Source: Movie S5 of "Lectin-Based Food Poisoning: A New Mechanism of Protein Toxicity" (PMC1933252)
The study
The authors make holes in the plasma membrane of cultured cells or gut tissue, with a laser or a needle, and test whether plant lectins (carbohydrate-binding proteins) affect membrane repair and mucus secretion.

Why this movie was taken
It is one of a set of laser-wounding movies of BS-C-1 cells (a monkey kidney epithelial line) comparing calcium conditions and different lectins. Here the cells were treated with Ulex europaeus agglutinin I (UEA); the lectin vehicle was PBS with 1.5 mM calcium. Green is FM 1-43, a dye in the medium that fluoresces in membranes and does not cross an intact plasma membrane; it labels the outer surface, and internal membranes if it gets inside. Single panel, confocal images. White arrows mark the wound sites; wounds (circular profile, 6.7 µm across) were made at the second frame. Stated interval 15 s, about 5 min in total; the file has 26 frames, so exact timing is unsure. No clock is visible. Scale bar 10 µm.

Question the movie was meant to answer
After laser wounding of UEA-treated cells, where does dye staining change, how much, and for how long?

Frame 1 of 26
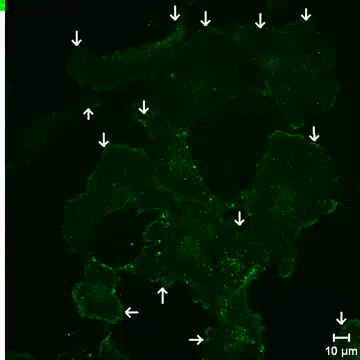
These BS-C-1 kidney epithelial cells form a spread, patchy sheet with cell-free gaps, and each cell is enclosed by a plasma membrane that holds back outside calcium and FM 1-43. The dye fluoresces weakly in water and brightly in lipid, so an intact cell should show a stained outer surface and a dark interior. When such a membrane tears, work in other cells shows that inflowing calcium triggers exocytosis of internal vesicles, including lysosomes, which adds membrane and helps close the hole, usually within seconds to a minute or so. The 1.5 mM calcium here should permit that repair. UEA binds fucose-containing glycans on surface glycoproteins and possibly on glycans newly exposed by exocytosis; the test is whether its presence leaves holes open, letting dye keep flooding onto internal membranes.

The cells are still unwounded and appear to be excluding the dye. Staining is confined to thin free margins and cell contacts, faint surface haze and scattered puncta, and the cell bodies are nearly as dark as the gaps. The puncta, clustered in some cells, are probably endosomes that took up dye by normal endocytosis, though surface folds could look similar. Most arrows point to free cell edges, where local dye entry would first reveal a breach.

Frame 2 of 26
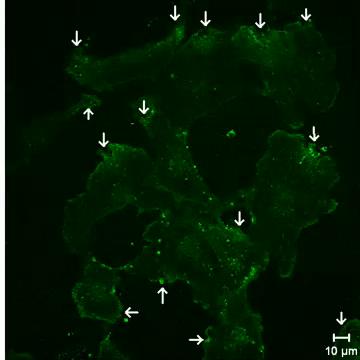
The laser has breached the margins of many cells, and FM 1-43 is now reaching membranes that the intact plasma membrane had shielded. Staining rises next to most arrows and fades inward. It is strongest in two cells: the right-hand cell, as a cluster of bright clumps, and one along the upper margin, which has a notched edge and a broad haze reaching inward past a small dark oval. That oval was already as unstained as open substrate before wounding, so it is probably a cell-free gap beside this cell. Dye entering through the hole probably binds ER and vesicle membranes nearest the wound first, and this capture would slow its spread and produce the gradient. Calcium-triggered exocytosis could also add dye-accessible membrane here, and staining alone cannot separate the two.

Small bright bodies just outside some wounded edges are probably shed or torn membrane. A few targeted cells, such as the small one at lower left, show little internal brightening, so they may have been barely breached or resealed quickly. Cell regions far from the wounds remain dim. One post-wound frame cannot show whether UEA blocks repair; continued brightening would suggest open holes, a plateau resealing.

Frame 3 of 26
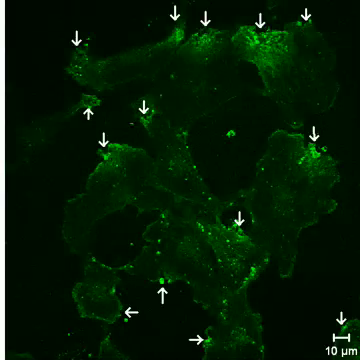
Dye is still reaching internal membranes about one nominal interval after wounding, but cells differ sharply. The notched cell on the upper margin takes up the most: its faint haze has become dense granules and mesh beside the wound, fading out some 25 µm inward, as expected if FM 1-43 enters through a still-open hole and binds ER and vesicles. Slow partitioning of dye already inside, or newly exocytosed membrane, could contribute. Its neighbour to the right stays dim apart from two brighter bodies flanking its wound, so dye appears confined to the breached cell.

The right-hand cell, the one left of the notched cell and the cell wounded beside a small gap in the lower sheet brighten more modestly, mostly near their wounds, while the small lower-left cell barely changes, consistent with early resealing or little breach. Such variation means UEA is not producing uniform, runaway entry so far.

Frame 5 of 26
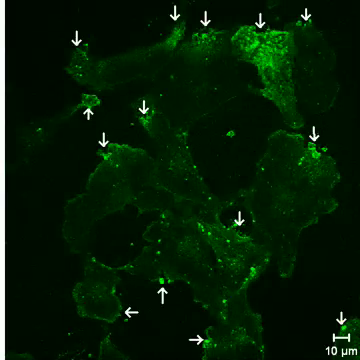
The notched cell has not yet resealed. FM 1-43 has now swept from the wound to its far tip, roughly 60 µm away, staining the cell body as a mesh that is still faint at the tip, while membranes near the wound have kept brightening. Redistribution of dye already inside would tend to deplete the wound end, so continued entry through an open hole fits better. The front has advanced about 12 to 20 µm per interval, slowly enough to suggest that ER and vesicles capture dye as it diffuses. It stops sharply at the right-hand neighbour, whose own membrane remains a barrier.

The cell to the left of it has gathered its haze into clumps at the wound, without clear spread inward, and the right-hand cell's staining has levelled off. The lower cell's haze has also begun to fade. These are consistent with resealing, the clumps perhaps being vesicles or fused membrane patches. Repair can thus apparently proceed in some UEA-treated cells, and one cell still open at this stage cannot be blamed on the lectin.

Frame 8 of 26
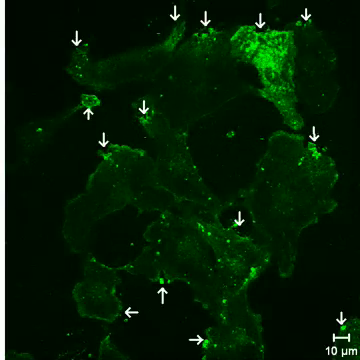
The notched cell is still open to the medium or has only just closed: FM 1-43 continues to build up on its inner membranes, most strongly mid-body and toward the far tip, while the notch persists. Dye moving down from the wound end could contribute, but that end has brightened too. Near the wound the stain remains in clumps separated by bare patches, which may be ER and vesicles fragmented and swollen by calcium overload, as in other badly injured cells; the pattern is filling in rather than coarsening.

Weakly stained pockets a few micrometres wide have become outlined just below the mid-body. They may be swollen vesicles or part of the nucleus, and staining alone does not decide.

The left neighbour has lost much of its haze and many granules, keeping clumps along the wound edge, and the right-hand cell's wound haze is fading too. Most other membranes have not dimmed, so bleaching is an unlikely cause. With no clear new inward spread, both cells have probably resealed despite UEA.

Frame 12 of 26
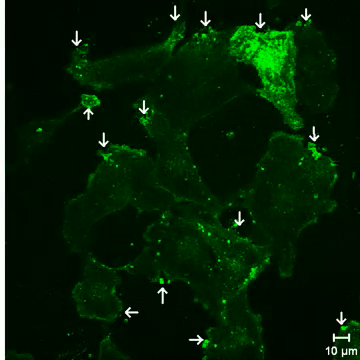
The notched cell has probably still not resealed, or closed only recently, about 2 to 2.5 minutes after wounding, beyond the seconds to a minute or so that repair usually takes in other cells with ample calcium (PMC6802926, PMC4814109). FM 1-43 keeps accumulating, but more slowly, and mainly where the cell already stained: the mid-body has gradually become an almost continuous bright patch and the wound end has gained some too, while the far tip has levelled off. With no donor region clearly dimming, continued entry explains this better than redistribution, though slow partitioning into crowded ER or clumping of damaged membranes could contribute. The slowing may mean binding sites are filling or the hole is narrowing. The cell keeps its outline, without obvious blebbing or rounding up.

The left neighbour and the right-hand cell keep stable clumps at their wounds. Only a faint haze has crept inward in the left neighbour, a small fraction of its wound staining and probably dye that entered earlier, so both still appear resealed in UEA. The lower cell has drawn its wounded margin back by one or two micrometres, leaving stained clumps in the gap and a bright new edge; it has probably withdrawn or shed damaged cytoplasm.

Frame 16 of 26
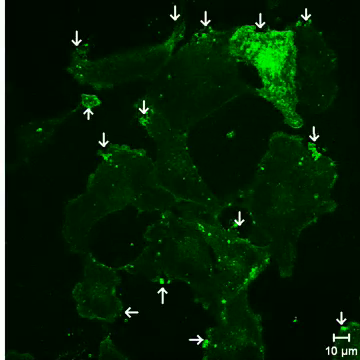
The notched cell's total FM 1-43 staining has levelled off by about 3 to 3.5 minutes after wounding, but dye is shifting within it. Its mid-body stays intensely stained with little further change, the lobe left of the notch has become patchier and dimmer, and the narrowing end toward the far tip is still gaining slowly. Loss or slow redistribution of stained membrane from the wound end would fit. Late resealing could explain the overall plateau, but so could an open hole with most accessible membranes already loaded, so it cannot be read as repair. A display ceiling could hide gains only in the core of the bright patch.

The cell's internal membranes remain disrupted: several ring-like profiles a few micrometres wide lie below the bright patch, probably swollen ER or vesicles. The far tip has hardly moved, and its stained rim was there before wounding, so the cell is neither retracting nor rounding up.

The left neighbour and right-hand cell gain no further inward staining, and the lower cell's wounded margin draws back a little more. Their lasting barriers support resealing in UEA, with the notched cell as the exception.

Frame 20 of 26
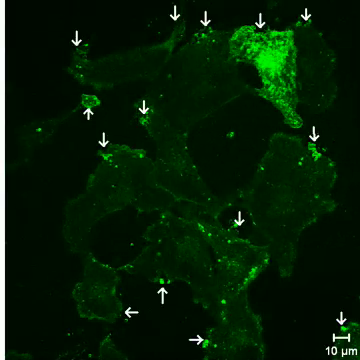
The notched cell has reached a near-steady, heavily stained state about 3.5 to 4.5 minutes after wounding. FM 1-43 stays bound throughout its internal membranes, with no further overall rise. The lobe left of the notch continues to thin into separate strands and clumps while the mid-body stays bright, which suggests local membrane loss or rearrangement; slow dimming across the field, probably bleaching, explains only part of it. The mid-body patch is about 15 µm across and lies where hazy puncta were clustered before wounding, so it is probably a membrane-rich region beside the nucleus, with ER and endosomes, though dye inside a damaged nucleus is possible.

The ring-like profiles are merging into the surrounding mesh, making the swollen-vesicle reading less secure.

The left neighbour and right-hand cell keep their wound-edge clumps without further inward staining. The wounded corner of the long cell beyond the left neighbour is instead losing its stain while its edge narrows, perhaps because damaged membrane is shed or that region withdraws from the focal plane. Barriers in these cells have therefore held for minutes in UEA, whereas the plateau still cannot show whether the notched cell resealed.

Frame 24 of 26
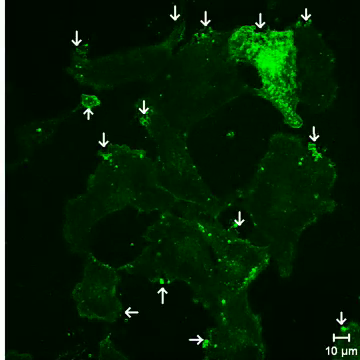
The notched cell is still moving dye internally about 4.5 to 5.5 minutes after wounding, although its total FM 1-43 staining is nearly steady. It stays loaded from wound to tip, with its bright mid-body essentially unchanged and its left lobe patchy but no dimmer. The narrowing end toward the tip has gained roughly 15% and looks more granular, even though membranes elsewhere in the field have not brightened. Dye and stained membrane are probably drifting from the loaded body into the far end as damaged ER and vesicles fragment; slow residual entry is also possible. Dye bound to internal membranes would keep the cell bright even if its hole had closed, so late resealing remains undecided.

Most other clearly wounded cells keep compact stained clumps at their wounds and relatively dark interiors, as does the notched cell's right-hand neighbour; the long cell's wounded corner has lost nearly all its stain. Their barriers have apparently held for minutes, so UEA here has not generally blocked resealing, with the reservation that some wounds may have been shallow. One movie cannot show whether UEA slows repair or contributed to the one failure.

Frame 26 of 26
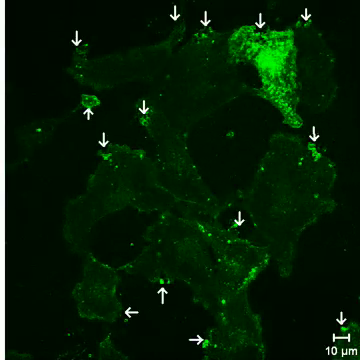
The wounded cells have not visibly changed state by the end, about 5 to 6 minutes after wounding. The notched cell keeps FM 1-43 on its internal membranes from wound to tip. Its bright mid-body patch is slightly softer at its edges and the staining below it a little coarser, changes small enough to be bleaching or focus drift as easily as continued breakdown of ER and vesicles. The cell neither gains dye nor empties, so the movie leaves open whether it finally closed its hole or simply saturated.

Its neighbours and the right-hand cell still hold their stained clumps at the wound edge, with no inward spread, and the lower cell's wounded margin rests about 3 µm behind its position just after wounding. Overall, dye entry stayed local and brief in most visible targeted cells, and extensive and lasting in one. Companion movies from this study show the contrast: dye spreads inward in nearly all wounded cells without calcium and in most treated with ConA or WGA, but stays local in cells with calcium alone. The UEA cells mostly resemble the latter, although some may have been only shallowly breached and the movie does not show how much UEA bound to them.

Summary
An intact plasma membrane keeps FM 1-43 outside. A breach admits dye onto ER and vesicle membranes, while calcium entry triggers repair exocytosis, as known from other cells (PMC4814109). Before wounding, these UEA-treated cells were dim inside. After wounding at frame 2, staining rose at most of the fourteen marked sites and the cells diverged. In most, dye stayed near the wound: staining mostly peaked by frames 3 to 8, and by frame 12, about 2 to 2.5 minutes after wounding, early haze in several had receded to edge clumps, with at most a faint inward haze through frame 26, about 5 to 6 minutes. This fits resealing, although shallow breaches could contribute. One cell at the upper margin behaved differently. Its staining spread about 25 µm inward within one interval, reached the far tip some 60 µm away by frame 5 (under a minute), and kept rising to about frame 12. Its total then stayed nearly level while the wound-end lobe lost about a fifth of its stain and the far end gained about a third. It probably failed to reseal promptly; the plateau could mean late closure or loaded membranes, with a display ceiling possible only in its brightest core. Its right-hand neighbour stayed dim.

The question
Staining changes mainly at wound margins, and throughout one cell. The movie shows where and for how long clearly, but how much only relatively. Local staining rises in frames 2 and 3, then usually fades or compacts into clumps by frame 12 that persist to frame 26. The exceptional cell at one of fourteen marked sites fills from wound to tip, brightens through frame 12, changes little in total afterwards, and remains stained at the end. Most cells therefore probably reseal with UEA present. Companion movies support this by pattern: with calcium and no lectin, or with SBA, dye stays near the wounds; without calcium, and in most cells with ConA or WGA, it spreads inward for minutes. Brightness cannot be compared strictly between movies, and UEA binding is not shown, so the one apparent failure cannot be attributed to the lectin.

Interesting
First, many resealed-looking cells keep clumps at their wounds for minutes. Similar clumps persist in the companion cells given calcium without lectin, so lectin crosslinking is not needed to form them. They may be fused repair membrane, damaged vesicles or shed material; their identity is uncertain. A lysosomal LAMP1 surface stain and dye washout would separate these. In one lower cell the wounded margin also drew back about 3 µm from such clumps, perhaps abandoning damaged cytoplasm.

Second, the process at upper left fills with stain within about three intervals and then keeps a bright, sharply bounded tip about 10 µm long, while the thin process behind it stays much dimmer to the end. The cell may have sealed off its damaged end, or the tip may be a separate fragment or collapsed membrane. I am moderately sure of the boundary, unsure of its cause. A cytosolic marker with photobleaching, or electron microscopy, would test continuity.

Third, the failed cell's brightest region becomes a compact mid-body patch about 15 µm across, not the wound edge. It lies where puncta clustered before wounding, so it is probably membrane-rich cytoplasm beside the nucleus, or possibly dye in a damaged nucleus; confidence is low to moderate. Nuclear, ER and Golgi markers with z-stacks would decide.

